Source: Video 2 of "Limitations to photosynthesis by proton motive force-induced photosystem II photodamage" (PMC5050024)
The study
The authors use Arabidopsis thaliana plants with altered chloroplast ATP synthase to ask how the thylakoid proton motive force affects photosynthesis. The "minira" lines lack the normal ATP synthase gamma-subunit gene ATPC1 and carry a copy with amino acid changes taken from ATPC2. The first number names the mutation, the second the independent transformant.

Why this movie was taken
It is part of a three-day whole-plant chlorophyll fluorescence screen; this is day two. Sixteen three-week-old rosettes are shown in a labelled 4 x 4 grid: wild type (Ws-2, top left) and 15 minira lines. White light follows a smooth 16 h sinusoidal day, from 39 up to 500 µmol photons per m2 per s at midday and down again, changing every 30 min. False colour gives calculated PSII quantum efficiency (phi II), from magenta (high) to blue (low); it is not raw brightness. Values are taken at the end of each light step. The clock (top right) runs from 06:27 to 21:57 over 32 frames, apparently 30 min apart. No scale bar.

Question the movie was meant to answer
How does PSII efficiency vary through a day of gradually changing light, and does it differ between lines?

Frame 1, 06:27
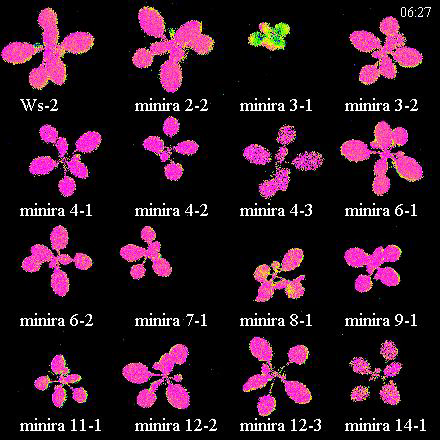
Each rosette's chloroplasts are running linear electron flow. Photosystem II (PSII) takes electrons from water and passes them through plastoquinone and cytochrome b6f to photosystem I, leaving protons in the thylakoid lumen. ATP synthase lets those protons out to make ATP, so its conductance helps set the proton motive force. From other work, when proton efflux is slow, the lumen acidifies, which slows plastoquinol oxidation at b6f and switches on energy dissipation (qE) in the PSII antenna. Both lower phi II, the fraction of absorbed light PSII uses for photochemistry. The altered gamma subunits probe that link, and the rising light will load it.

Now, in dim early-morning light, electron acceptors should be mostly available and most PSII centres open. Ws-2 and most minira lines accordingly show uniformly high phi II, with lines 4-1, 4-2 and 9-1 at least as high as wild type. The stunted minira 3-1 is already well below the rest and uneven between leaves, and 8-1 is mildly lowered in patches. A deficit at such low light could mean an over-acidified lumen or damaged PSII; phi II alone cannot separate them. The speckling in 4-3 and 14-1 is probably pixel dropout rather than leaf physiology.

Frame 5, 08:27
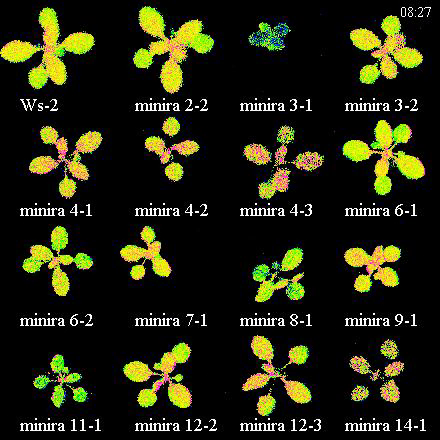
As the morning light climbs, absorbed energy is outrunning the chloroplasts' ability to move electrons onward, so phi II falls at each step in every line, including Ws-2. More PSII centres are probably closed and more antenna energy lost as qE as proton influx acidifies the lumen. Linear electron flow may still be rising, since it scales with phi II times light absorbed.

Brighter light separates the lines. Minira 11-1, near wild type at first, drops clearly below it, a light-dependent deficit that could reflect slow proton efflux or weak downstream electron sinks. Minira 3-1 sinks lowest and 8-1 loses efficiency unevenly, while 4-1, 4-2, 9-1 and 12-3 stay somewhat above Ws-2.

Within many rosettes, the rounder, probably older outer leaves fall further than the centre. Leaf age could explain this, but so could shading or steeper angles of the young leaves. Separating qE from centre closure needs NPQ and qL.

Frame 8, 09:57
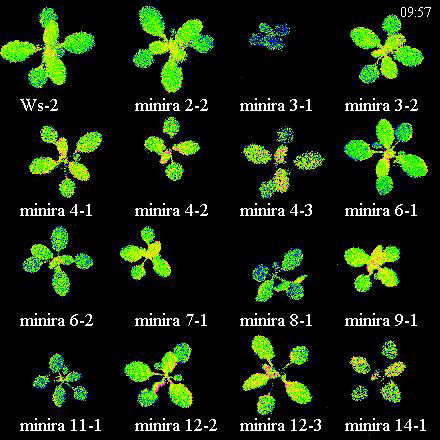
The chloroplasts are moving further into light saturation: each rise in light adds more excitation than the electron transport chain can use, so phi II keeps falling in every rosette, step by step with no rebound. qE adjusts within minutes in other work, so each value probably reflects near-adjusted regulation, although slower photoinhibition could be adding to the loss.

Comparing transformants is now informative. Minira 6-1 has slipped slightly below Ws-2, joining 6-2, but their shared gamma substitution need not be slowing proton efflux: in the study's companion qE movie of the same plants, both quench about as much as Ws-2 at this hour. Minira 8-1 and 11-1 decline further, and there the qE images do show clearly more quenching than wild type, which fits a more acidic lumen. Minira 3-1 is near the bottom of the scale while 3-2 stays close to wild type, so one mutation does not dictate one phenotype; transgene expression, and thus ATP synthase abundance, may differ. Minira 4-1, 7-1, 9-1 and 12-3 stay somewhat above Ws-2.

The contrast within rosettes has sharpened, with outer round leaves losing most and centres least. That fits greater light capture or lower capacity in those leaves.

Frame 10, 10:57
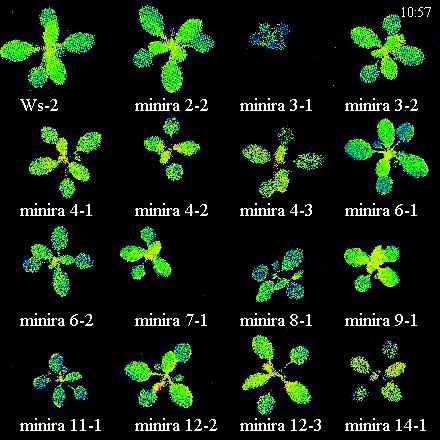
The chloroplasts are still losing PSII efficiency as the light climbs toward midday, but by smaller steps than earlier in the morning. Light on a sinusoidal curve should already be rising more slowly by now, so electron transport probably has time to stay close to balance with qE and PSII closure. Phi II alone cannot show whether total electron flow is still increasing.

In Ws-2, 2-2 and 3-2, the round outer leaves fall further while the centres, though also losing efficiency, stay higher. Minira 6-1 shows this strongly: its two round leaves lose most, while its inner leaf drops about as much as the broad blades but from a higher starting point. The loss therefore depends on leaf age or light capture as well as genotype. Minira 4-1, 9-1 and 12-3 keep a modest lead over Ws-2, perhaps through less qE or stronger electron sinks; the leads of 4-2 and 7-1 are smaller. Minira 4-3 cannot be ranked with confidence, because its leaves are losing calculable pixels.

Minira 3-1 is now at the bottom of the scale. Its gaps probably reflect a variable fluorescence too small to calculate reliably, not lost tissue.

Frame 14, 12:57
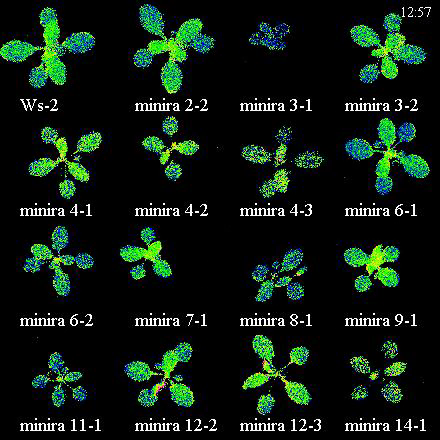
The chloroplasts are approaching a midday steady state, in which electron transport, qE and PSII closure nearly balance the incoming light. If the day peaks near 14:00, the sinusoid adds only about a fifth more light over these two hours. Phi II accordingly drifts down slightly in most rosettes, with over half of the loss by 11:57 in Ws-2 and smaller change afterward. With phi II falling this little, linear flow is probably near its plateau.

Most of the remaining loss is in outer leaves. Those of Ws-2, 2-2 and especially 6-1 sink further while their centres fall less. Minira 9-1 keeps a high centre and, as a whole rosette, its lead over Ws-2, although one outer blade has fallen to the level of a wild-type blade.

Minira 8-1 and 11-1, already low, do not level off early: they lose at least as much as Ws-2, and 8-1 clearly more, so their gap to wild type persists or widens. Their regulation has evidently not run out of range. The companion qE movie of the same plants agrees, since quenching in both is still rising over these hours and is far above wild type. Minira 3-1 stays at the bottom of the scale, where further decline would be hard to detect.

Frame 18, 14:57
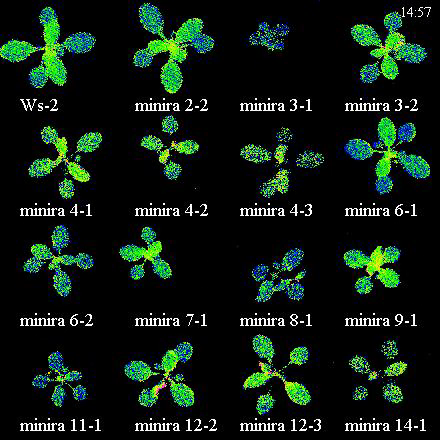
The chloroplasts hold a midday steady state, with almost no lasting change in phi II in Ws-2 or most minira lines. On the sinusoid, light here should stay within a few percent of its peak, so this stretch is close to a constant-light test. Electron transport, qE and PSII closure appear balanced, and linear flow is probably near its plateau.

Two hours near 500 µmol photons caused no general downward drift. That argues against strong, accumulating photoinhibition in most lines, though PSII repair could be matching damage. The outer blades of 6-1, and perhaps those of 8-1, end slightly lower, but the shift is barely larger than the frame-to-frame scatter.

The differences between lines persist, with the centre of 9-1 still high and 8-1 and 11-1 still low, so they look like stable operating points rather than slow adjustment. Minira 3-1 stays at the scale's floor and cannot test this. Falling light will show how reversible the losses are.

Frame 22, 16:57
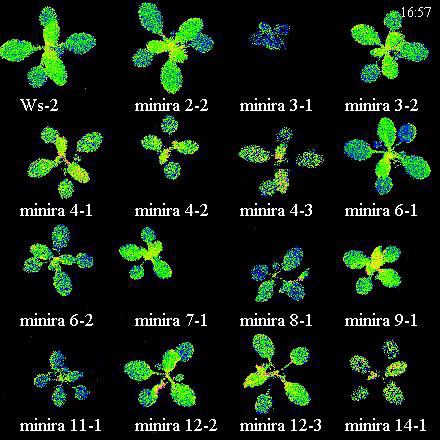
The chloroplasts are beginning to recover PSII efficiency as the light eases. On a sinusoid peaking near 14:00, it should have fallen only about 15% by now. With less excitation arriving, more PSII centres can reopen, and slower proton influx should let the lumen become less acidic and qE relax. Phi II barely changes in the first half hour, then edges up in Ws-2, 2-2, 3-2, 7-1, 9-1 and 12-3. A rise this early suggests that at least some of the midday loss was reversible regulation.

Inner leaves and larger blades gain, and the round leaf of Ws-2 joins them, while the round leaves of 8-1 and 11-1 and one in 6-1 lag. In 6-1, two big blades improve but remain low. Minira 8-1 also edges up at nearly every step, through its larger blades, whereas 11-1 shows no consistent gain until the last step. Slow proton efflux keeping qE engaged is a reasonable explanation for both: the companion qE movie of the same plants shows their quenching still several times that of Ws-2 at this hour. Sustained damage could add to it.

Minira 3-1 stays near the scale's floor, but its gaps are filling slightly, which supports the earlier view that they were uncalculated values.

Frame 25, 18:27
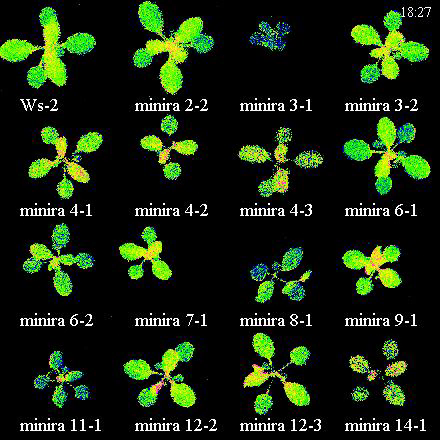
The chloroplasts now recover PSII efficiency across nearly the whole collection, as light falls by somewhat more than a fifth on the expected sinusoid. Phi II climbs gradually over the three steps, in Ws-2, 2-2, 3-2, 7-1, 9-1, the minira 4 lines and the rest. Probably PSII centres are reopening while slower proton influx lets qE relax. Total electron flow need not be rising, since less light is absorbed.

If the day is symmetrical, light now matches 09:57, and phi II in Ws-2, 6-1, 6-2 and most other lines is back at its 09:57 level. Four hours near peak light therefore left almost no trace at this intensity, which favours reversible regulation over lasting damage. In 6-1, the two big blades and even the lagging round leaf regain about their morning values. Centres still lead, especially in 9-1 and 4-3.

Minira 8-1 and 11-1 gain at least as much as Ws-2, from much lower levels, so most of their midday deficit is reversible too. Both nonetheless sit slightly below their own matched morning values, a small carry-over that Ws-2 lacks; residual quenching, weak sinks or some damage could explain it. Minira 3-1 brightens only slightly, and its gaps have neither filled further nor reopened.

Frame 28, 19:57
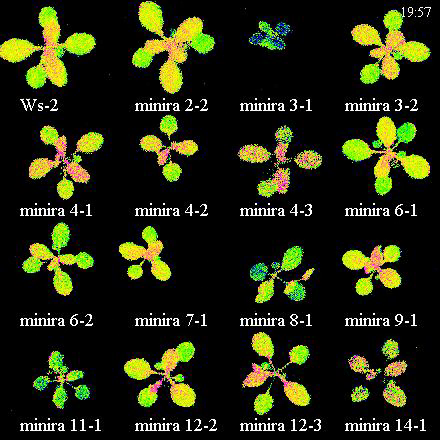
The chloroplasts regain PSII efficiency faster now, because each evening step removes a larger share of the light, more than a third over this interval on the expected sinusoid. Phi II rises at every step in most rosettes, consistent with PSII centres reopening and qE relaxing as proton influx slows. Linear flow is probably falling even so, because absorbed light is dropping steeply.

The big blades of 6-1 now approach those of Ws-2, and its lagging round leaf climbs too, so most of its midday loss was reversible. Minira 6-2 follows in even steps. Round outer leaves still trail the centres, even in Ws-2.

Minira 11-1 and most of 8-1 also recover but remain below wild type and about a tenth of the display range or less below their own values at 08:27, the matching morning light, whereas Ws-2 is back to its own. One round leaf of 8-1 is still especially low; part of the other is now covered by a younger, more efficient leaf, which makes it look split. In 3-1, the smaller upper leaf and the lower edge leave the scale's floor over the last steps, while other leaves stay low. The companion qE movie of the same plants shows 3-1 still strongly quenched at this modest light, which supports an over-acidified lumen there, though PSII damage could add to it.

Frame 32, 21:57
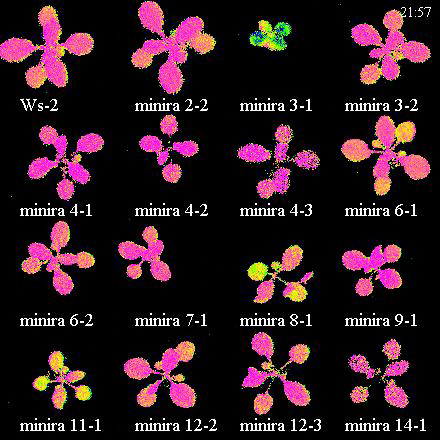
The chloroplasts return toward light-limited electron flow at dusk, when incoming light is low enough for most PSII centres to stay open and qE to relax. Phi II rises at every step, and Ws-2 and most minira lines end near or slightly below their dawn values. If the schedule is symmetrical, light now matches 06:27, so most of their midday loss was reversible regulation.

What remains separates the lines. Minira 11-1, near wild type at dawn, is still clearly lower in its leaf blades, outer and inner, and its gap to its own morning values has widened as the light dimmed. Quenching does not explain it: in the companion qE and qI movies of the same plants, both signals in 11-1 are now as low as in Ws-2. More closed PSII centres, through restricted electron flow or damage that does not quench, is the likelier guess. In 8-1, the lower blade almost recovers, the upper one partly, and both round leaves lag; the worst of these still carries raised qI. Minira 3-1 gains at every step but stays patchy and lowest, with qE and qI both above wild type, so part of its deficit is light-dependent, on top of one already present at dawn. The round leaves of 6-1, and more mildly of Ws-2, also trail.

Small round organs near the centres of 6-1, 8-1 and 12-2, probably cotyledons, lag too, supporting age as a factor.

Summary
PSII drives electrons from water through plastoquinone and b6f, filling the lumen with protons that ATP synthase releases. From other work, slow release acidifies the lumen, which restrains b6f and engages qE (PMC4383579); PSII closure and qE both lower phi II.

At 06:27, dim light left phi II high in Ws-2 and most minira lines, but already low in 3-1 and mildly low in 8-1. Rising light lowered it everywhere, steeply by 09:57 and slowly toward noon, with 8-1 and 11-1 losing at least as much as wild type. Around 12:57–14:57 it held nearly steady, with outer leaves lowest, 8-1 and 11-1 low, 3-1 at the scale's floor and the centre of 9-1 high. Recovery began by 16:57, was widespread by 18:27 and accelerated to dusk. At matched light (09:57 and 18:27) Ws-2 and most lines had the same phi II. At 21:57 most rosettes were near dawn values, whereas 11-1, 8-1, 3-1 and many round leaves remained lower. Mostly reversible regulation explains this cycle best. This movie does not measure qE, lumen pH or ATP synthase activity, but the companion qE movie shows quenching rising and falling with the light, most strongly in 3-1, 8-1, 11-1 and outer leaves.

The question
The movie answers the descriptive question clearly: phi II varies inversely with light, falling from 06:27 to about 12:57, levelling through 14:57 and recovering by 21:57. It answers the line comparison partly. Minira 3-1 is clearly lowest throughout; 11-1 separates from Ws-2 by 08:27 and is still lower at 21:57; 8-1 is lower and patchy; 9-1 is modestly higher, especially in its centre, with 4-1 and 12-3 similar as whole rosettes. Smaller differences are uncertain, since each line is one rosette and leaf position matters. Lost pixels make 4-3 and 14-1 unreliable near midday. Scale limits hide changes in 3-1 near midday and possibly in the best lines at dawn. The movie alone does not show why lines differ.

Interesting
1. Minira 11-1 is near wild type at 06:27 but distinctly lower at 21:57. At matched light it is only slightly lower in the evening at 18:27, and the gap widens as light dims. Its qE and qI have fallen to wild-type levels by 21:57, so closed PSII centres or weak electron sinks fit better than sustained quenching. Under the constant light of day one it did not drift, and much of the deficit had gone by dawn of day three. I am confident of the difference, not the cause. Dark Fv/Fm, qL and P700 redox measurements would test it.

2. Round, probably older organs lose more phi II and lag at dusk, even in Ws-2 and strongly in 6-1. The qE movie shows them quenching far more than the centres. ATP synthase and b6f both decline as leaves age (PMC4383579), which could do this; so could less light reaching young centres. The pattern is clear; age is a moderate guess. Flattened leaves of known age under equal light would separate these.

3. Minira 3-1 is stunted and inefficient while 3-2 tracks wild type despite sharing its mutation. In 3-1, qE is already raised by 07:27, as expected if its proton efflux is slow, whereas 3-2 quenches like wild type or less. Different transgene expression or insertion damage could explain this. The contrast is certain, its cause open. Replicate siblings, ATP synthase immunoblots and electrochromic-shift decay would help.

